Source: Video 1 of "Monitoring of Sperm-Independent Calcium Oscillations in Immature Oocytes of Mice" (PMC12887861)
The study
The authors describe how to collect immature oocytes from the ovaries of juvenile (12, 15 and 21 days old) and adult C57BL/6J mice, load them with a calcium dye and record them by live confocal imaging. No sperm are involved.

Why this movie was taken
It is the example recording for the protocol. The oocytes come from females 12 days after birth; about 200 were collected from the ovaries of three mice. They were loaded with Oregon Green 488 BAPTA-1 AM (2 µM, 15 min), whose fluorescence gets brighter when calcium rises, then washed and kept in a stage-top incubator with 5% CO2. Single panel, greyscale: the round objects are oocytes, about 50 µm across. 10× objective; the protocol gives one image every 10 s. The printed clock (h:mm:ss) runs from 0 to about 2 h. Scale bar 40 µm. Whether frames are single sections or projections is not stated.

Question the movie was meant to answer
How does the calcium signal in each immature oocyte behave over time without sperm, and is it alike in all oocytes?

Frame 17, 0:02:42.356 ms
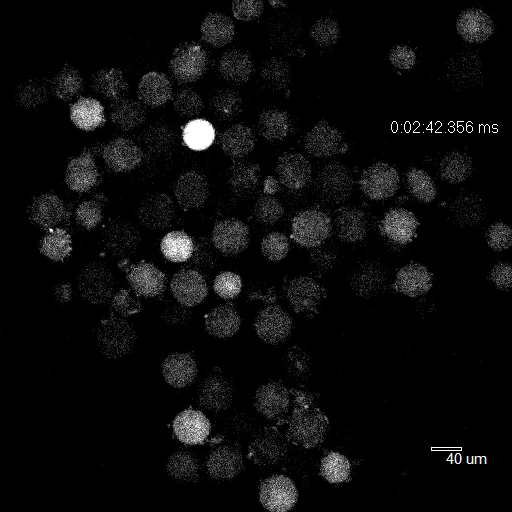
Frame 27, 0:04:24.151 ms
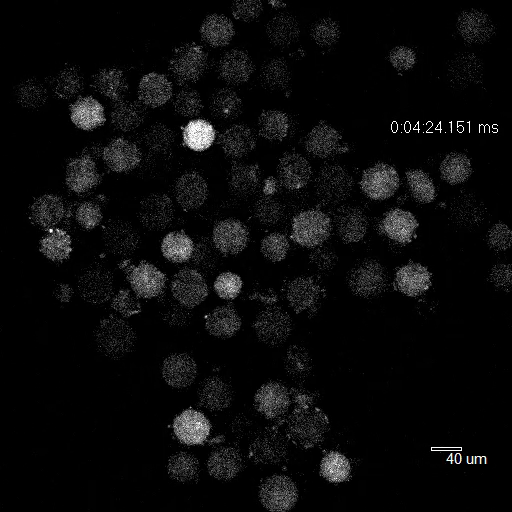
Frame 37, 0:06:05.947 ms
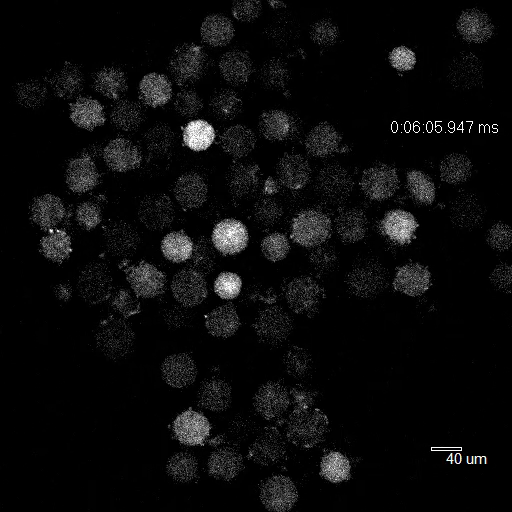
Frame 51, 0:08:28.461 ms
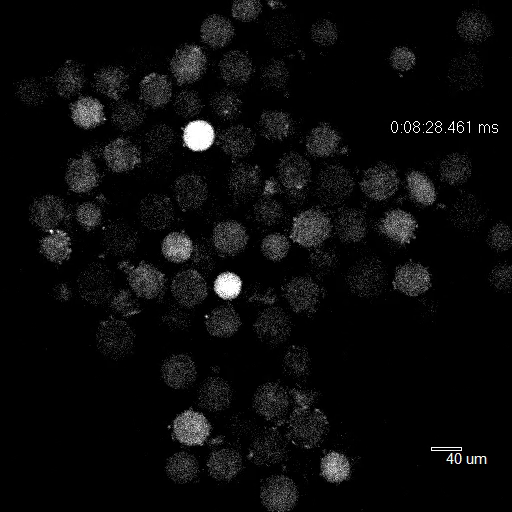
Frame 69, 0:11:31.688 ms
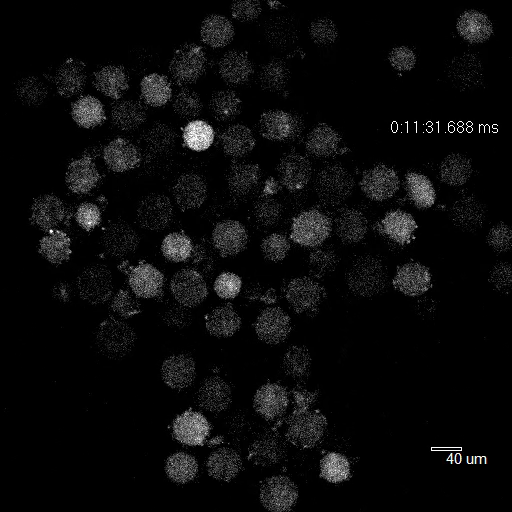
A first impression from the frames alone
An oscillator whose period stretches towards infinity while its spikes stay near full size. Seen: this cell spikes near 1:20, 3:23, 5:45, 8:28, 12:33 and 21:01, so its waits grow (about 2.0, 2.4, 2.7, 4.1 and 8.5 min). The last spike is still strong and across the whole cell, and then the cell stops. Inference: a lengthening period with preserved spike size, then silence, is what an excitable system does as its drive slips below threshold (slower store refilling, falling IP3 or falling entry). Draining stores or failing dye would instead shrink the spikes. Display clipping limits the amplitude claim, and this is one cell.

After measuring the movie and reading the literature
One egg cell's calcium pulses slow, then stop
One small immature mouse egg cell fired six calcium pulses of similar relative size at widening gaps and then fell silent, but its longest gap held one or two small failed rises, the cell faded soon afterwards, and its neighbours as a group did not slow down before stopping.

What could not be tested comes first. The movie holds no test of cause: store size, calcium entry and IP3 were not manipulated, peaks are clipped, and only every second frame is available. Two field-wide checks also came out against a general claim. The last wait is the longest in only 6 of 27 oocytes with at least four spikes, and small rises occur in only 9 of 24 unusually long waits, at a rate (0.040 per min) little above that in 11 cells without detected spikes (0.029 per min). The account below is therefore about one cell.

That cell, a small oocyte, lights up across its width six times, at 1.4, 3.4, 5.8, 8.5, 12.6 and 21.0 min, with waits of 2.0, 2.4, 2.7, 4.1 and 8.5 min, and then never again in two hours. Estimating the clipped part from unclipped pixels gives peaks 1.7 to 2.3 times baseline, and 2.1 for the last two. Relative size is kept, although the estimated raw peak falls 19% from spike 4 to spike 6. The field agrees on this point: the last spike is about as large as earlier ones (median ratio 1.01 in 27 cells). Spikes shrinking away as stores drain is not what is seen.

The longest wait is not empty. A clear whole-cell rise at 17.6 min and a weak one at 14.9 min lie inside it, and another weak one follows the last spike at 25.1 min; none was found in the first four waits. A rise as strong as the one at 17.6 min occurs in 2 of 165 quiet windows, one as weak as that at 14.9 min in 9 of 165. The first reader named missed spikes in the long waits as a refuter, so a period running smoothly to infinity is weakened. A run-down with one or more failed cycles fits better, but a brief full spike between stored frames is not excluded: thinning to 40 s loses real spikes.

The silent cell may not be healthy. It fades to 23% by about 58 min against a field median of 60%, and turns patchy. Earlier stopping goes with more fading in 33 cells (Spearman 0.69), a correlation only. At 22-26 min the cell was still at 89%, so fading alone does not hide the first missing spikes.

Effectively 1 of 22 oocytes shows this steady slowing, with 0.31 perfectly rising trains expected by chance. The source paper's Figure 6A already plots a milder example without comment, and calcium-dependent spontaneous oscillations are known in mouse GV oocytes. This is an ordinary case of a known kind, with a small detail worth checking in raw 10 s data.

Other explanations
1) Irregular spiking with no special drift in this cell, picked because its order happened to rise: 0.31 perfectly rising trains expected by chance among 22 cells; last wait longest in 6 of 27 cells, with no excess evident. Against: the rise here is smooth and fourfold. Probability 0.25. 2) Smooth stretching of the period towards infinity at constant size (first reader): for, 5 rising waits and kept relative size; against, at least one failed rise inside the longest wait, which is the reader's own refuter, and five waits cannot show divergence. Probability 0.12. 3) Dye loss or damage as the sole cause: for, the cell fades to 23% and turns punctate, and earlier stopping goes with more fading in 33 firing cells (Spearman 0.69, p 1e-5); against, at 22-26 min it still has 89% of its earlier brightness, so fading does not hide the first missing spikes. Probability 0.12. 4) Undersampling: thinning to 40 s loses the last spike in one phase, so a spike under 20 s at 14.9 or 17.6 min is not excluded; even frames are not stored. Probability 0.06.

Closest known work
Nearest: the source paper's own Figure 6A (opened), same outline in another oocyte. PMC5041074 (opened in passages): spontaneous oscillations in mouse GV oocytes, faster with more external calcium and blocked by NS8593; differs in giving no account of single-cell run-down in the passages read. PMC12595522 (opened): companion study, percent of oscillating oocytes only; its Figure 1D was not seen. PMC6423007 (opened in passages): in HeLa cells oscillations end when IP3 falls below a range after agonist removal; different cell, imposed cause. PMC12373179 (opened in passages): HEK293 spike intervals are random and can drift during a train. PMC12341962 (opened in passages): model with slow drift of total cell calcium through oscillation types. PMC5687696, PMC7429721 (opened in passages): calcium entry supports oscillations. Carroll and Swann 1992 is known only as a reference in a check. What is left as new: one steeper example (waits growing about fourfold) with failed rises in the last wait.

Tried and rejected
General slowing before silence: rejected (last wait longest in 6 of 27; median trend -0.17 in 22); cell (286,125) instead shortens its intervals from 6.1 to about 3 min. Failed rises as a general filler of long waits: not supported (9 of 24). Small rises in this cell's first four waits: none. Repeated or spliced frames: none. Drift: about 2 px or less up to 60 min. Lamp or focus cause of the small rises: rejected by split-pixel and other-cell correlations. Even frames requested but not stored.

